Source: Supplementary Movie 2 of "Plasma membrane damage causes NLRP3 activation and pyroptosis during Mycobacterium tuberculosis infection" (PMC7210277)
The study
The authors infect human macrophages with Mycobacterium tuberculosis (Mtb) and use time-lapse and correlative microscopy to follow inflammasome activation and the fate of single cells.

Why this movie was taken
It is one of three example movies that go with the scoring of cell fates in a long time-lapse experiment. The cells are THP-1 macrophages (a human monocytic line differentiated with PMA) expressing ASC-GFP (green), an inflammasome adaptor protein that gathers into a bright speck if an inflammasome assembles. The bacteria are Mtb H37Rv expressing BFP (blue). DRAQ7 (magenta) is in the medium; it is a DNA dye that cannot cross an intact plasma membrane. A grey background, probably transmitted light (not stated), is also visible. No inhibitor is mentioned. Single-panel confocal time-lapse; the printed clock runs from 0.00 to 397.50 min, about 1.25 min per distinct frame (worked out from the frame count). It is not stated whether zero is the time of infection. No scale is given for the movie.

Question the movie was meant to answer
What happens over time to the shape, ASC-GFP signal and DRAQ7 signal of an infected cell?

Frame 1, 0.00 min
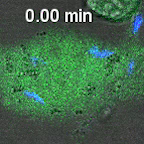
A THP-1 macrophage lies spread and attached, with several rod-shaped Mtb bacteria or small clumps within its outline. A single view cannot prove that each one is inside, but macrophages readily take up Mtb into phagosomes. In other work, the bacterium's ESX-1 secretion system damages phagosomal and sometimes plasma membranes. Damage to the plasma membrane lets potassium leak out, and the sensor NLRP3 responds by nucleating ASC, which polymerises into a single speck. The speck recruits and activates caspase-1, which matures IL-1β and cleaves gasdermin D, whose pores can kill the cell by pyroptosis. The movie tests whether and in what order this cell assembles a speck, changes shape and loses its membrane barrier.

At this point the inflammasome is unassembled: ASC-GFP is diffuse through the cell, somewhat stronger over the thicker centre, with no speck. The plasma membrane still excludes DRAQ7, since no nucleus is stained, so the cell is infected but apparently alive. Small dark granules in the cytoplasm are probably vesicles or lipid droplets. Another Mtb clump lies near the cell's edge, beside a rounded, granular neighbour that is only partly in view; its rounding alone does not show that it is dying.

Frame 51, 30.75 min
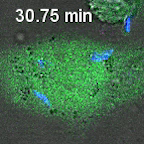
The macrophage holds its infection without assembling an inflammasome over these 30 minutes: ASC-GFP stays diffuse with no speck, and no nucleus takes up DRAQ7, so the plasma membrane still keeps the dye out. Subtle phagosomal damage or potassium loss would not show here, but any such stress has not yet led to a visible ASC speck.

The cell is still actively motile. Its left margin draws inward, and the two Mtb groups on that side move with it toward the cell centre, while the clump on the opposite side shifts less and pivots. Unequal movements like these point to remodelling of the cell, probably by actomyosin, rather than stage drift, and bacteria travelling with the cytoplasm fit an intracellular position. A thin extension of the lower edge also changes shape. The small Mtb near the right side fades, returns and then disappears, so it has probably left the confocal plane rather than been killed. The clump beside the rounded neighbour now lies closer against it.

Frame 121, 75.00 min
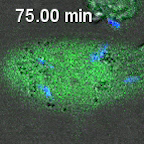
The macrophage carries its infection to 75 minutes without assembling an inflammasome. ASC-GFP is still diffuse with no speck, even around the Mtb clumps, and no nucleus stains with DRAQ7, so simply harbouring these bacteria has not been enough to trigger visible ASC assembly.

The cell begins to narrow. After about 45 minutes its lower margin draws in steadily and its left end tapers, so the footprint in view shrinks by about a tenth. The pointed lower extension persists through most of the interval, then thins and largely withdraws near the end. This is probably actomyosin-driven retraction; there is no blebbing, swelling or collapse to suggest death. The large Mtb clump gradually tilts within the cytoplasm while the two left-hand groups move little, which suggests local cytoplasmic movement.

Mtb comes back into view on the right, faintly and intermittently before becoming clear, supporting the earlier reading that a bacterium there had left focus. The clump at the rounded neighbour swings along beneath that cell's edge, apparently still touching it, though uptake cannot be judged.

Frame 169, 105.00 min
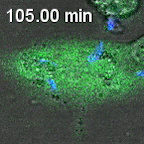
The macrophage is still alive at 105 minutes, with no inflammasome assembled, but it keeps narrowing: its footprint in view has lost another tenth since 75 minutes, about a fifth since 45. The lower margin and the tapered left end both draw inward, and the lower-left Mtb group shifts toward the cell centre with the nearby granules. This slow contraction could be ordinary motility or early loss of adhesion; the movie does not tell them apart.

ASC-GFP stays diffuse with no lasting speck; the small pale points among the granules flicker and are probably refractile vesicles. No nucleus takes up DRAQ7, so the plasma membrane still keeps the dye out.

The lower extension, which had nearly withdrawn, grows out again from about 80 minutes. By 94.5 minutes it is a thin process with dark granules along it, and it persists to the end, so the cell can still protrude while its body contracts. The granules are probably vesicles that entered along microtubules.

The right-hand Mtb dims near 85 minutes, then returns and moves outward, again fitting focus changes. The clump at the rounded neighbour turns to point away from that cell, so it seems tethered to its surface rather than clearly engulfed.

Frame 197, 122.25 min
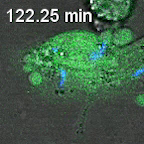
The macrophage abruptly leaves its slow remodelling and starts to bleb, the first clear sign of acute injury or a death programme. It stays spread through about 113 minutes, and by 117 the granules at its tapered end look more crowded. By 120 smooth, round blebs bulge from that end and from the margin by the rounded neighbour. At 122.25 there are more, another round body lies near the right side, and the upper cell body is domed and sharper-edged.

Blebs form where membrane detaches from the actin cortex and pressure pushes cytoplasm out. These are filled with diffuse ASC-GFP, so protein is still retained, and no nucleus takes up DRAQ7. A small pale point near an Mtb group looks refractile rather than a convincing ASC speck. Blebbing therefore precedes clear speck assembly here.

One bleb arises near the large Mtb clump's tip, so bacterial membrane damage is possible, but early apoptosis could also bleb. The neighbour's Mtb vanishes, probably out of focus.

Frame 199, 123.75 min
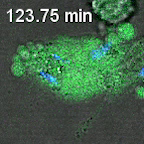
The macrophage moves from isolated blebbing to whole-cell contraction within about 1.5 minutes. The blebs at its tapered end multiply into a cluster, while the one by the rounded neighbour becomes rounder and brighter with ASC-GFP. The thin lower sheet draws in and thickens, so diffuse ASC-GFP now fills it almost as strongly as the upper body, and the dome seen before is lost. The granule-bearing process stays behind as a thin, straighter strand, probably still anchored at its tip.

Mtb are carried along: the lower-left group swings round to lie along the retracting margin, and a second piece of the upper group comes into view. This probably reflects strong actomyosin contraction squeezing cytoplasm into blebs, perhaps driven by calcium entry through a damaged membrane, though neither is measured here.

ASC-GFP has not leaked out noticeably, DRAQ7 is still excluded, and the pale point, paired with a dark spot, still looks refractile. Injury or death signalling therefore continues ahead of any convincing speck.

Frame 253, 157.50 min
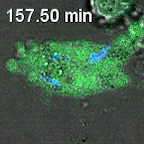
The macrophage stops short of collapse and stays contracted but alive-looking for about half an hour, while the cell bordering it probably dies by pyroptosis. Between 126 and 129.75 min the diffuse ASC-GFP over the right-hand border disappears, exposing a granular, unlabelled cell body and leaving this macrophage's margin concave. A compact, intensely bright ASC-GFP body comes into view there at 127.5 min and is last seen at 135.75; faint DRAQ7 appears in the granular cell from about 133.5. Soluble ASC vanishing around one bright body, with dye entry minutes later, is the order expected of pyroptosis, so the body is most likely that neighbour's speck, although some of the lost signal may be this cell's own retracting edge. The right-hand Mtb, now gone, may also have been the neighbour's.

In the macrophage itself change slows. The thin process vanishes, with only dark granules left beyond the cell. The left-hand blebs rearrange without fully retracting, and those by the rounded neighbour stretch into a chain pointing away from the body. Healthy blebs usually retract within minutes as the cortex re-forms, so cortical repair is probably impaired.

Its own ASC-GFP remains diffuse, the pale points still look refractile, and no nucleus in this cell stains with DRAQ7. The macrophage was already blebbing before the neighbour's bright body came into view, and its injury has triggered neither a convincing speck nor obvious membrane rupture.

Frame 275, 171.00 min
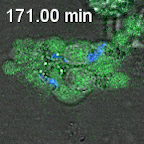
The macrophage leaves its half-hour plateau and begins to swell, probably because its injured membrane can no longer control ion and water entry. Little changes until 162 min. By 165 two rounded, rimmed bodies emerge in the middle of the cell, most likely nuclei, meaning either a binucleate macrophage or two tightly apposed cells; the earlier "upper body" and "lower sheet" may partly reflect this pair. By 167.25 a broad, smooth bulge pushes out of the lower margin and enlarges to 171, while the left-hand blebs fill out and the right-hand lobe rounds up.

ASC-GFP dims through the body and less of it overlaps the large Mtb clump, which fits dilution by water or slow leakage, though a focus shift could contribute. It still forms no convincing speck, and the likely nuclei show no clear DRAQ7 staining. Ballooning therefore precedes obvious dye entry, which suggests osmotic, lytic injury rather than apoptotic shrinkage. The Mtb stay nearly in place.

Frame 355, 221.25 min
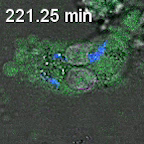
The macrophage now loses its membrane barrier: DRAQ7 begins to reach its DNA, still without a convincing ASC speck. Only scattered faint flecks mark the lower rimmed body before about 190 min. Both bodies stain more clearly from about 200, the lower one ahead, and by 221.25 a distinct arc lines it. This supports reading them as nuclei; peripheral chromatin may be binding the first dye to arrive. Overlying ASC-GFP could hide earlier staining, so the onset is approximate. One binucleate cell or two apposed cells both remain possible.

ASC-GFP falls before DRAQ7 is clear: the signal across the cell drops by about a quarter between 171 and 195 min, and more slowly afterwards. The rounded neighbour kept a steady signal through the first two hours, so bleaching alone is an unlikely cause; dilution, leakage of soluble protein or a focus change could each contribute.

The lower bulge stops growing by about 180-185 min, holds until 210.75, then collapses within about 6 minutes. By 219.75 another smooth bulge lifts from the upper margin beside the large Mtb clump, while the right-hand lobe has faded into a broader margin. The cell has therefore probably shifted fluid from one weak patch to another rather than simply lost its pressure. Its Mtb clumps stay in place, as if held in a stiffening remnant. Other Mtb appear transiently near the rounded neighbour, apparently outside this cell.

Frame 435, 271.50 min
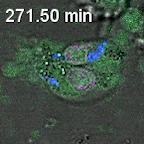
The macrophage leaks slowly instead of rupturing: DRAQ7 builds up as flecks along the periphery of both nuclei over these 50 minutes, yet the staining stays patchy. DNA in a fully opened cell usually stains strongly and fast, so the membrane breaks are probably small or few. The lower nucleus stays ahead of the upper one, which could reflect its position in the cell, the focal plane or a separate cell; the pace does not settle whether this is one binucleate cell.

ASC-GFP fades further but now slowly, most visibly in the lobe beside the rounded neighbour, which shrinks and separates from the main body. Much of the remaining diffuse signal stays in the cytoplasm and left-hand blebs. Most of the fall in ASC-GFP came before this, ahead of clear DRAQ7 staining, so the movie does not show that the protein leaves more slowly than the dye enters. No speck forms.

The cell still holds some pressure. The bulge at the upper margin disappears between 227.25 and 228.75 min just as a smooth, shallow bulge returns along the lower margin, where it then persists. Such an abrupt exchange probably reflects fluid moving between weak points of the cell edge. The Mtb clumps, blebs and granules barely move, which fits a cell that no longer drives its own motility.

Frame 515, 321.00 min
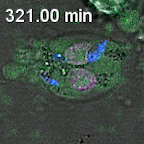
The macrophage keeps reshaping while its barrier fails, so it behaves like a leaky bag still under some pressure rather than a burst one, but its footprint does not clearly grow. At about 300-305 min a second smooth, shallow bulge lifts from the upper margin as the lower bulge draws back slightly, giving the cell body a more oval outline. Fluid shifting under a weakened cortex is the likely cause; continued water entry through small membrane breaks may add to it.

DRAQ7 gains only modestly: its flecks spread further into both nuclei and the arc on the lower one is more distinct, but neither fills uniformly. The last ASC-GFP-filled lobe toward the rounded neighbour has gone by 279.75 min, probably by emptying or detaching, and the left-hand blebs are fainter. Diffuse ASC-GFP still fills the main body, fading only slightly, and no speck forms. The round body beside the neighbour fades at a similar slow pace, so some bleaching cannot be excluded here.

The Mtb clumps and dark granules hardly move, consistent with lost cytoplasmic transport.

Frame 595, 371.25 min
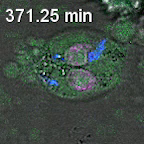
The macrophage swells once more and then holds its shape without bursting. Its upper margin lifts from a shallow bulge into a broad dome at about 327 min, within a few minutes, while the lower bulge keeps its form, and the outline then barely changes to the end of this interval. A sudden step followed by a plateau suggests that a patch of weakened cortex gave way and the membrane came to a new balance, rather than steady inflation; no cortical actin is labelled to test this.

DRAQ7 rises slightly and stays uneven, clearest along the outer-facing edges of both nuclei, with a rim and flecks rather than uniform filling. This fits slow dye entry and binding to chromatin at the nuclear periphery. The upper nucleus looks a little rounder, but it has not condensed or fragmented as in classical apoptosis.

Diffuse ASC-GFP remains weakly in the body and left-hand blebs, with no speck, so this slow lytic injury still shows no visible inflammasome assembly. The round body beside the neighbour moves closer, and its ASC-GFP varies from frame to frame, probably with focus. The Mtb clumps stay put without obvious growth; their persistent BFP does not prove they are alive.

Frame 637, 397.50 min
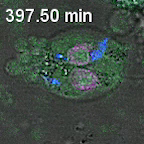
The macrophage ends the movie as a swollen, leaky but unburst remnant, and its state barely changes over these last 26 minutes. DRAQ7 stays at the rims and in flecks of both nuclei without filling them. Weak ASC-GFP remains diffuse in the body and left-hand blebs, with no speck, and the Mtb clumps keep their places relative to the nuclei.

The round body by the neighbour nearly loses its ASC-GFP by 388.5 min, shows it again at 393.75 and dims once more by the end, while its outline remains. Signal that returns like this points to a focus change or movement rather than emptying through a membrane break.

Overall, this cell narrows slowly after 45 min, blebs and contracts near 120, swells from about 165, and admits DRAQ7 clearly from about 200, all without visible ASC assembly. The bordering cell, with its bright ASC body and prompt dye entry, shows that the reporter can mark a speck in this same field. That favours slow, lytic death without an ASC speck, possibly from Mtb membrane damage, although caspase-1-independent inflammasome signalling, secondary necrosis after apoptosis and a speck outside the focal plane cannot be excluded.

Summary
The macrophage senses bacterial damage through inflammasome sensors; when one fires, diffuse ASC polymerises into a speck that activates caspase-1. Here the cell carries several Mtb groups from 0 to about 113 min with diffuse ASC-GFP and DRAQ7 excluded. It still extends and withdraws processes, but from 45 to 105 min its footprint shrinks by about a fifth. Between 117 and 122 min it blebs abruptly, and by 123.75 it contracts. It then holds a contracted, blebbed shape until about 162 min, while a bordering cell shows a compact bright ASC body, loses diffuse ASC-GFP and takes up DRAQ7 within minutes, as expected of pyroptosis. From 165 the macrophage swells and two likely nuclei become visible as ASC-GFP falls, which fits water entry and loss of soluble protein. DRAQ7 is clear at both nuclei from about 200 min and accumulates slowly to 397.50. Smooth bulges form, collapse and re-form at different margins, and the cell ends ballooned but not burst, with weak diffuse ASC-GFP and no visible speck. The likely course is slow, lytic death without visible ASC assembly. Mtb-inflicted membrane damage is a plausible cause, but the movie does not show it.

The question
The movie answers clearly for the order of events in this cell. The spread macrophage (0.00), narrower by 105.00, blebs and contracts (about 120-124 min; still contracted at 157.50), then swells (from 165) and stays ballooned (271.50, 397.50). ASC-GFP stays diffuse and forms no convincing speck; its fastest fall, from about three quarters of its starting level at 157.5 to under half by 195, comes before DRAQ7 is clear. Scattered DRAQ7 flecks precede clear staining from about 200 min, roughly 80 min after blebbing starts, which then builds up along the nuclear edges.

It answers only partly why the cell dies. A speck outside the focal plane cannot be excluded, and neither caspase-1 nor bacterial membrane damage was tested. An absent caspase-1 response would not clear NLRP3 either: in THP-1 cells, Mtb necrosis that needed NLRP3 but not caspase-1 has been reported (PMC3257557). Early blebbing also leaves room for apoptosis that becomes lytic, a known route (PMC5216131), although the nuclei do not condense or fragment. One cell cannot show how common this fate is.

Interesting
DRAQ7 stays weak and mostly peripheral in both nuclei for about 200 min. In the paper's pyroptosis example a nucleus stains more strongly within about 5 min of first uptake, if the displays are comparable. Small or few membrane lesions, or chromatin binding that favours the nuclear edge, could explain the slow course, but nuclear dyes differ in how they cross membranes and are poor gauges of the lesion (PMC8289853). The earlier fall in ASC-GFP also argues against simple sieving by size, unless dilution or focus caused it. Adding dyes or dextrans of graded size, and detergent at the end, would separate restricted entry from restricted binding.

The cell waits about 40 min between blebbing and swelling. It may partly repair its membrane before ion control fails. The pause is clear, but repair is a guess. Calcium and potassium reporters, labelled ESCRT-III and an ESX-1-deficient strain would test it.

Two fates seem to unfold side by side. The bordering cell's bright ASC body is visible from 127.5 to 135.75 min, with dye entry in that cell from about 133.5, whereas the macrophage takes more than an hour longer to stain and forms no speck. The reporters therefore work in this field. The macrophage was blebbing before the body came into view, so the neighbour's death need not be the trigger, and being next to a speck did not visibly seed assembly here. I am fairly confident of the neighbour's pyroptosis, less so of any contact. Three-dimensional imaging and adding purified specks to healthy and injured macrophages would test this.

